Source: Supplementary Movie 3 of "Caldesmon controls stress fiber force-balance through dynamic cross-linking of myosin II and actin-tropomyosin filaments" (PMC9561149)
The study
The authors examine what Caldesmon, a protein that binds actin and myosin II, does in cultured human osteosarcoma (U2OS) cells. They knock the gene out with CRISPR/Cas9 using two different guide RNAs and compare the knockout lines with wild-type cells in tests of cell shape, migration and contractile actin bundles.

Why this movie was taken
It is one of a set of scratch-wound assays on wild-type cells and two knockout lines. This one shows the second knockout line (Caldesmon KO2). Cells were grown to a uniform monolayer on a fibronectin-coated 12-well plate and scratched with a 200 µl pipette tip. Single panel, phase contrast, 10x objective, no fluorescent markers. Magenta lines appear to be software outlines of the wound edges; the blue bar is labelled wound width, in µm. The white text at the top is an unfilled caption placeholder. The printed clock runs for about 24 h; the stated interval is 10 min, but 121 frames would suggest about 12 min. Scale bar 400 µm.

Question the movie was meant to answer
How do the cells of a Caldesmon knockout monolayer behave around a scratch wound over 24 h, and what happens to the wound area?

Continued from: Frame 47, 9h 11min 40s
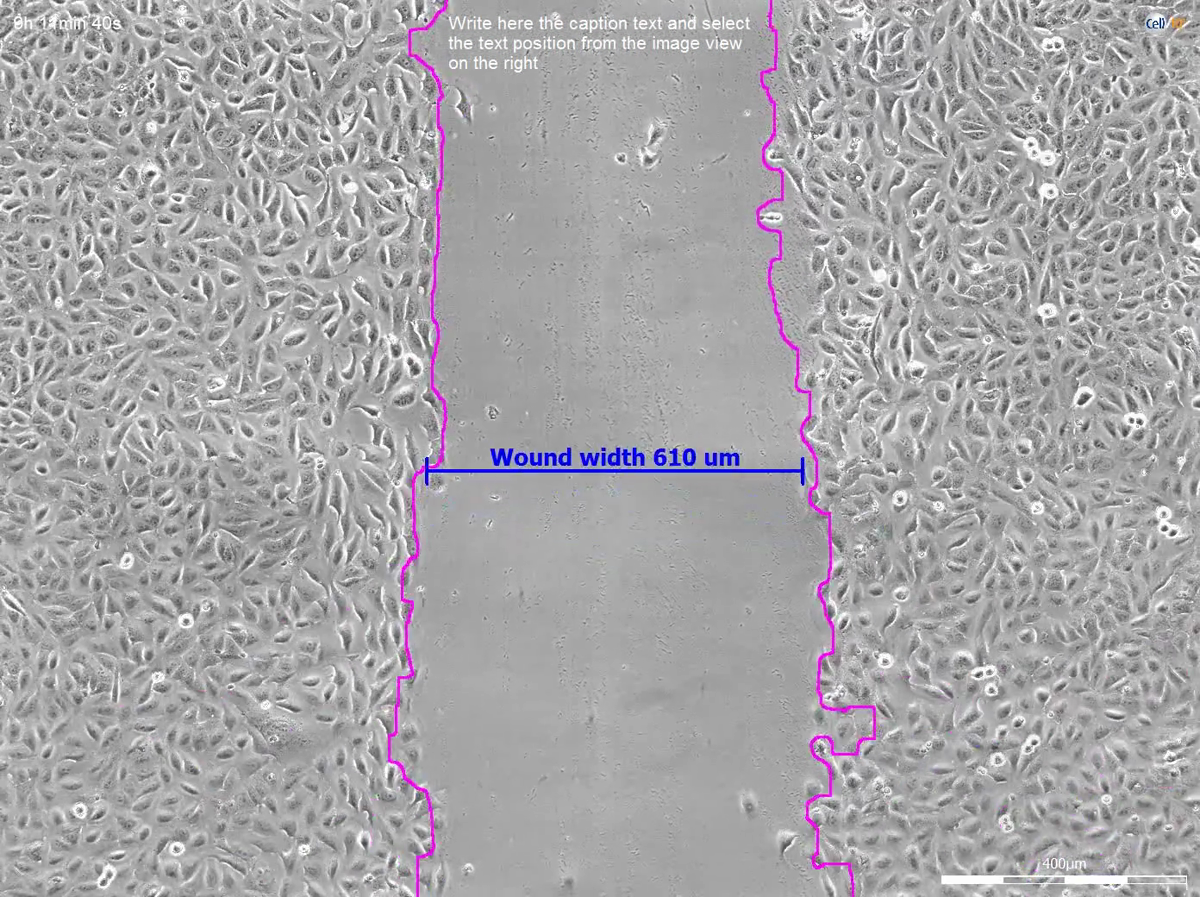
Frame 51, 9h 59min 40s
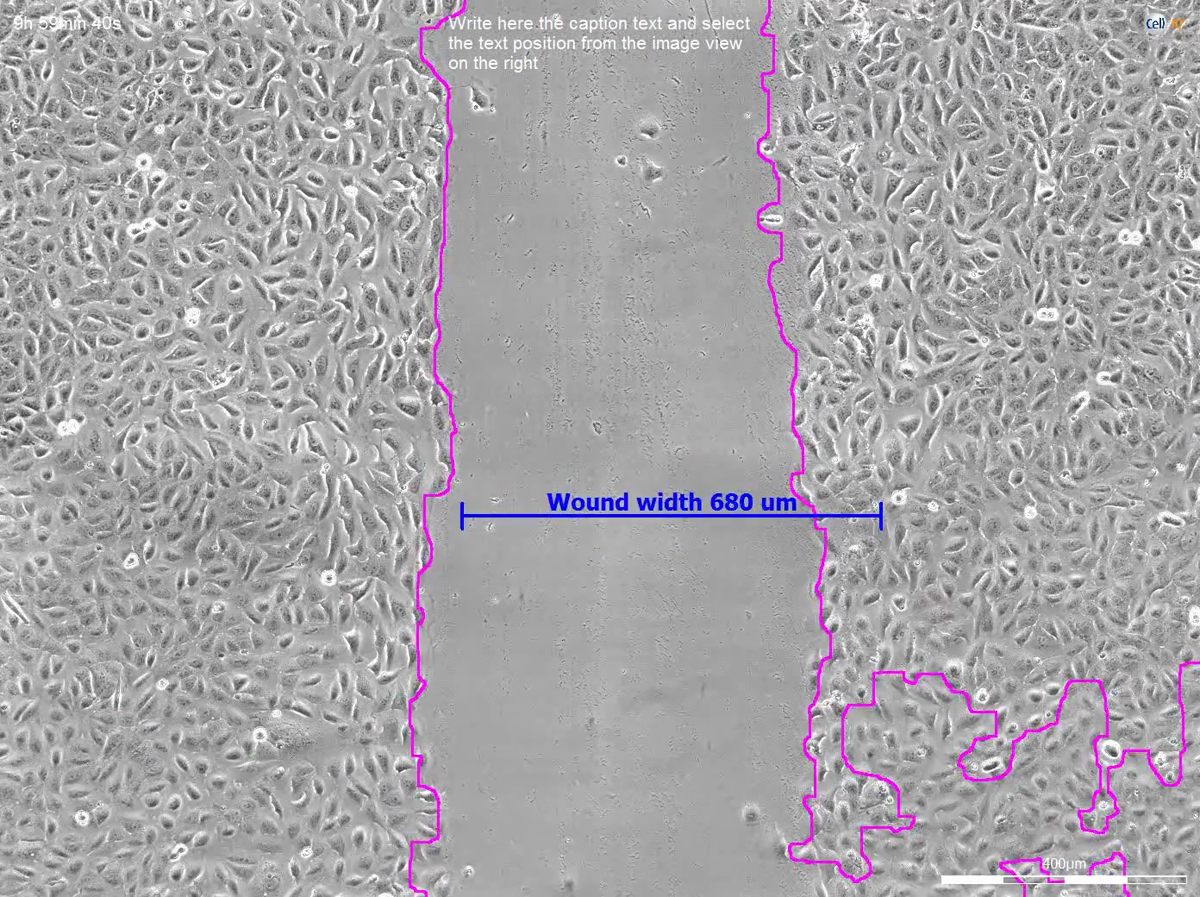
The knockout fronts are still closing, at about the recent slower pace. Printed width falls from 610 to 591 µm in about 36 minutes, which suggests 16 µm/h per side, but the visible margins gain only 8–10 µm each over the interval, roughly 10 µm/h per side. The slowdown since the first hours therefore continues. The final 680 µm includes occupied monolayer on the trailing side, not retreat.

The lone cell ahead of the leading front moves about 30 µm farther out, faster than the margin, so a cell lacking Caldesmon can sustain directed crawling without close neighbours. The presumed daughters in the gap separate more clearly, probably through their own traction. A small body also crosses roughly 165 µm of gap, over 3 µm/min, which is much faster than the spread cells; it is probably a loosely attached cell or fragment drifting rather than crawling.

New doublets appear well behind the leading front, while a bright cluster on the trailing side largely flattens. Division and respreading thus continue on both sides, without visibly driving the edge.

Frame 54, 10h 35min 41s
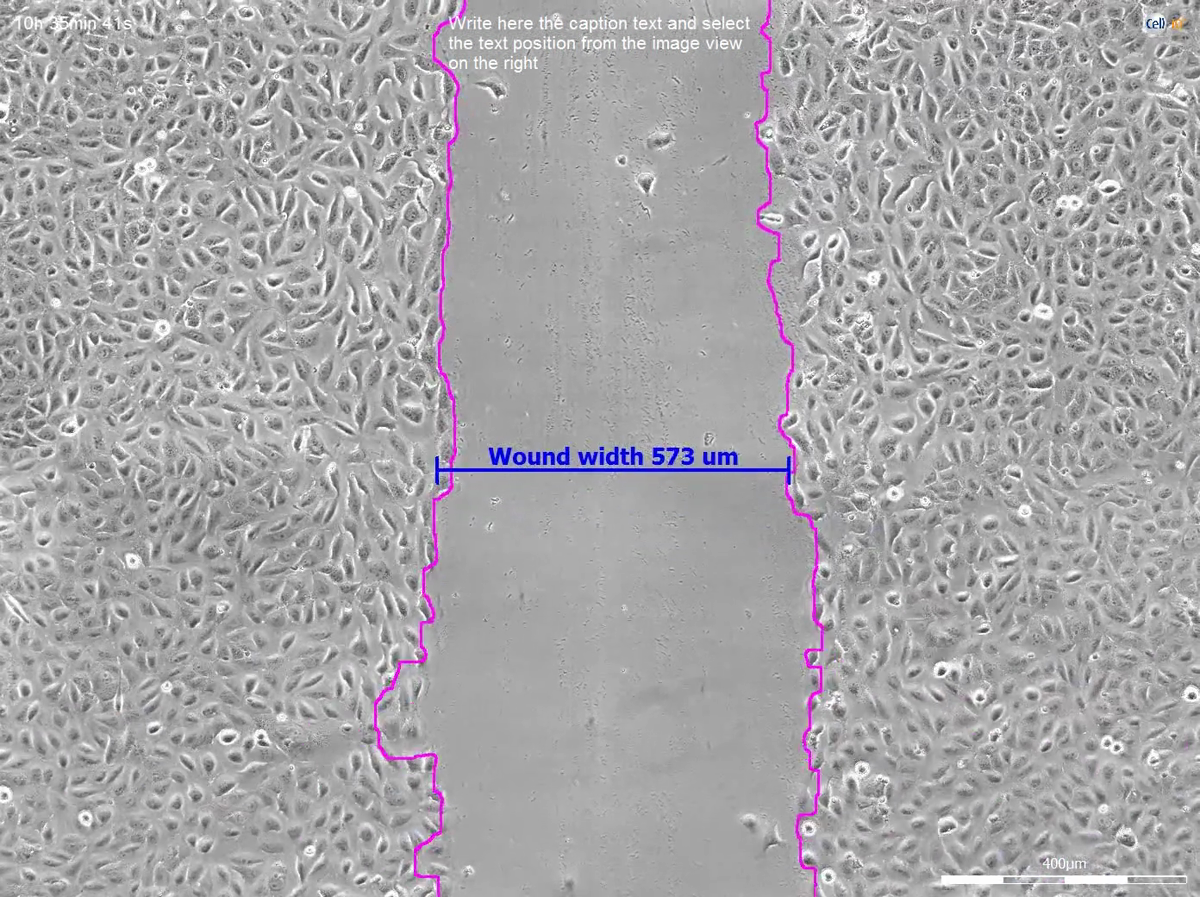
The knockout fronts keep closing at about the recent pace. Clean widths fall from 591 µm about 48 minutes ago to 573 µm, roughly 11 µm/h per side, a slight underestimate because the outline now cuts into occupied monolayer on the leading side.

The lone cell ahead of the leading front elongates and moves about 20 µm farther, so its solitary crawling persists. The presumed daughters change shape but barely travel. Near the trailing margin, a stranded rounded cell flattens and sends a process toward the monolayer, probably as new integrin adhesions form. The small drifting body keeps crossing the gap at several µm/min, again too fast for crawling.

Behind the leading front, one rounded cell becomes a doublet within about 12 minutes and blends into the monolayer by 36; two others also become doublets. Furrowing and respreading thus proceed quickly without Caldesmon. A newly rounded cell at the trailing margin may be entering mitosis.

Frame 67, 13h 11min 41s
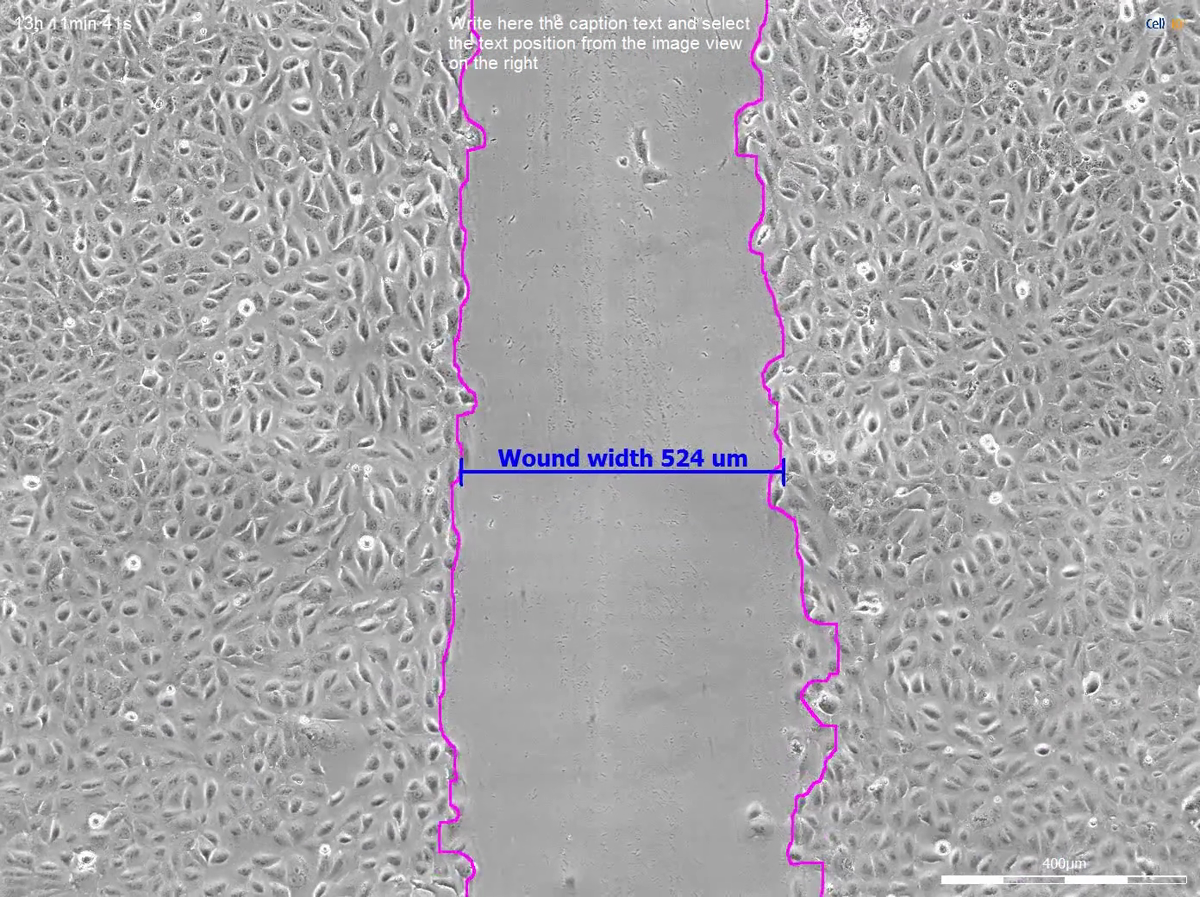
The knockout fronts are still closing the gap at the recent pace. Width falls from 573 to 524 µm over 156 minutes, about 9 µm/h per side. Most of the printed fall comes in the first 84 minutes, but the late flattening is the outline cutting into trailing-side monolayer: the visible margins close at about 11 µm/h per side throughout. The trailing front now advances as much as the leading one, each by roughly 30 µm, with several border cells bulging ahead.

The lone crawler no longer stands clear of the leading front; it meets an advancing border cell and has probably rejoined it, so its solitary excursion was temporary. The presumed daughters in the gap elongate and come close together end to end, reversing their separation, again with little net travel.

The rounded cell at the trailing margin becomes a doublet within about 12 minutes and flattens over roughly the next half hour, and a cell just behind it divides in step, so border cells furrow and respread without Caldesmon on this front too. Deeper behind it, a bright cluster forms and then largely disperses, consistent with mitosis and respreading, though loss of dying cells is possible.

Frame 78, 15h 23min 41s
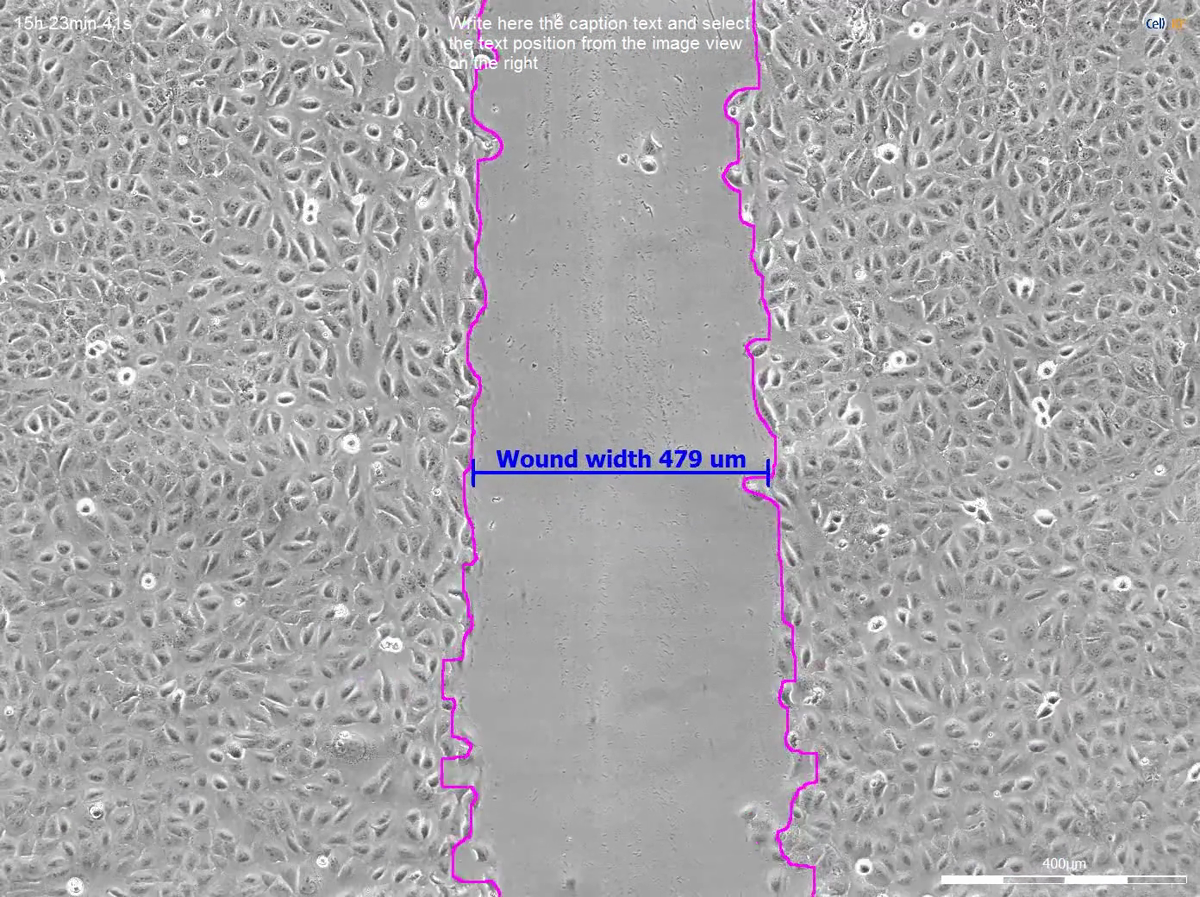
The knockout fronts are still closing at a steady pace. Width falls from 524 to 479 µm in 132 minutes, about 10 µm/h per side. The slow and fast steps within this period partly reflect the outline entering and leaving occupied monolayer. Both fronts gain roughly 20–40 µm where their margins are clear, and border cells still bulge forward individually.

Rounded and paired cells keep appearing on both sides in about the same number as before, so there is no sign of a synchronous wave of mitosis. Behind the trailing front, one cell rounds up and becomes a doublet within 24 minutes. Elsewhere there, a small, granular, phase-bright round cell stays round throughout without splitting. Late in the interval a spread neighbour beside it rounds up, becomes a doublet within about 24 minutes and begins to flatten, leaving the round cell unchanged. The long-rounded cell is therefore probably dead or poorly attached rather than in a slow mitosis, while division next to it runs quickly. Most of these cells lie too far back to push the edge directly.

The presumed daughters in the gap bend and elongate, then become compact, still without travelling.

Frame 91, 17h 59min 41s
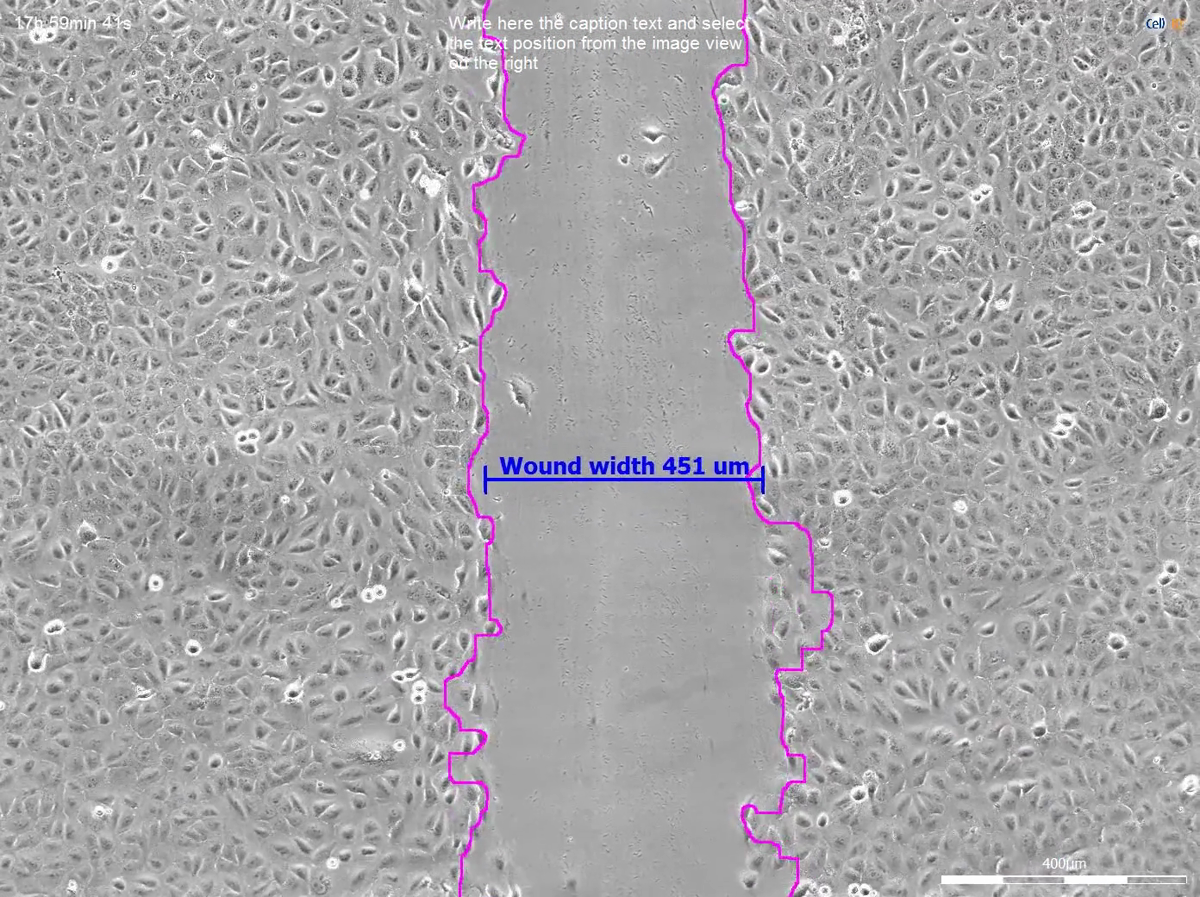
The knockout fronts are still closing, perhaps a little more slowly: width falls from 479 to 448 µm in about 132 minutes, roughly 7 µm/h per side. The final 451 µm is inflated where the outline cuts into occupied monolayer on one side.

Opposite that cut, a border cell bulges forward, detaches and ends as a spread, irregular cell clearly ahead of its neighbours. It travels roughly 50 µm in under two hours, several times faster than the margin. Crawling machinery therefore need not limit the front; many other border cells lie along the edge and are perhaps weakly polarised toward the gap. The presumed daughters in the gap separate again but stay put.

Behind the same front, two nearby rounded cells become doublets within about 24 minutes; one blends into the monolayer 24 minutes later. Another stays round throughout, over 2.5 hours, suggesting mitotic delay, poor attachment or death, without showing that Caldesmon loss caused it.

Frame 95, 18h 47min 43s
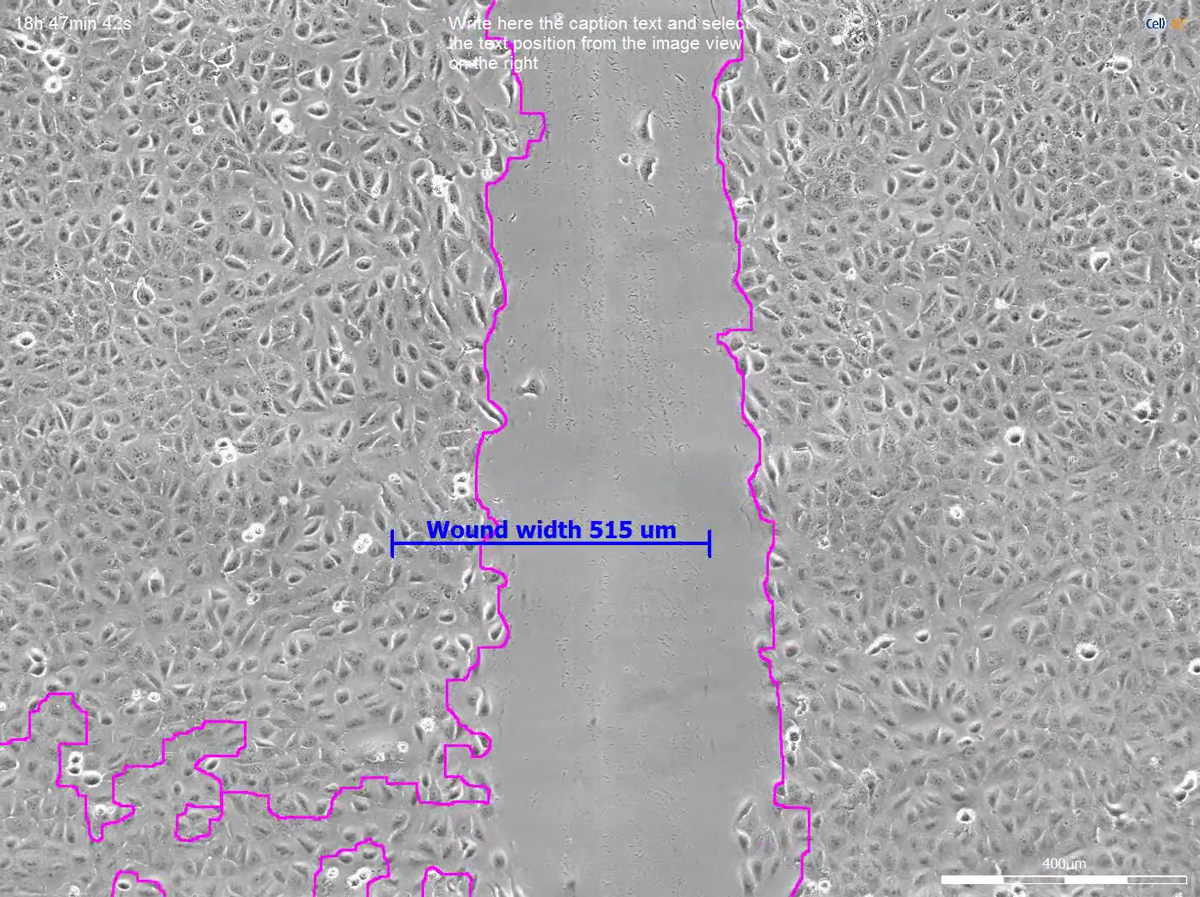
The knockout cells are still closing the gap slowly from both fronts, each gaining about 7–9 µm on average over 48 minutes. The border of the front that released the escaped cell reaches farther in places, by about 10–25 µm. The width reading drops from 451 to 424 µm over about 36 minutes, but part of this comes from the outline dropping occupied pockets and briefly counting bare substrate as filled. The final 515 µm is a large cut into intact monolayer, not retreat.

One border cell elongates and bulges steadily outward, while the escaped cell just ahead becomes compact and travels only 10–20 µm farther. Protrusion thus still varies from cell to cell. Farther along, in a shallow recess, a cell just behind the margin rounds up and becomes a doublet within about 24 minutes, again showing rapid furrowing without Caldesmon. Its rounding may hold that stretch back until the daughters respread, though one division cannot prove this. The presumed daughters in the gap change shape but stay put.

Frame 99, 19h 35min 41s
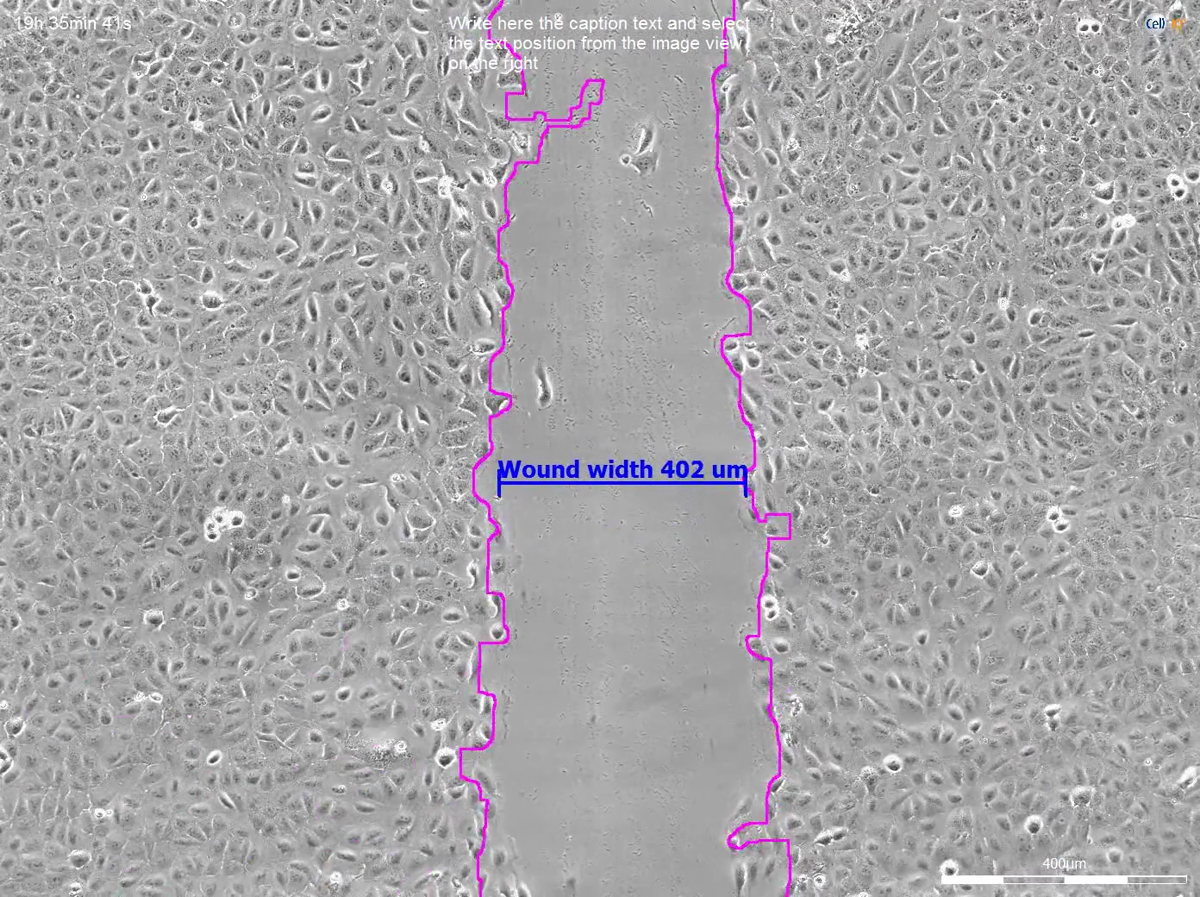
The knockout fronts keep closing gradually. The swing from 515 through 538 to 402 µm is mostly the outline releasing intact monolayer. Against the cleaner 448 µm two hours ago, closure is roughly 11–12 µm/h per side, so the slight slowdown suspected then was probably measurement noise.

In the shallow recess, the daughters lose their bright rounded shape and flatten within about 12–24 minutes, probably by re-engaging integrins and extending actin-driven margins. That stretch still lags, so mitotic rounding alone probably does not explain the recess, though the daughters have had little time to advance. Deeper in the monolayer, another doublet also stretches apart and blends in within 24 minutes, while a new bright cluster forms, probably neighbouring mitoses.

The escaped cell moves roughly 20 µm farther but lengthens parallel to the margin, suggesting that its polarity is no longer firmly aimed across the gap. The presumed daughters in the gap come back together, still without travelling far.

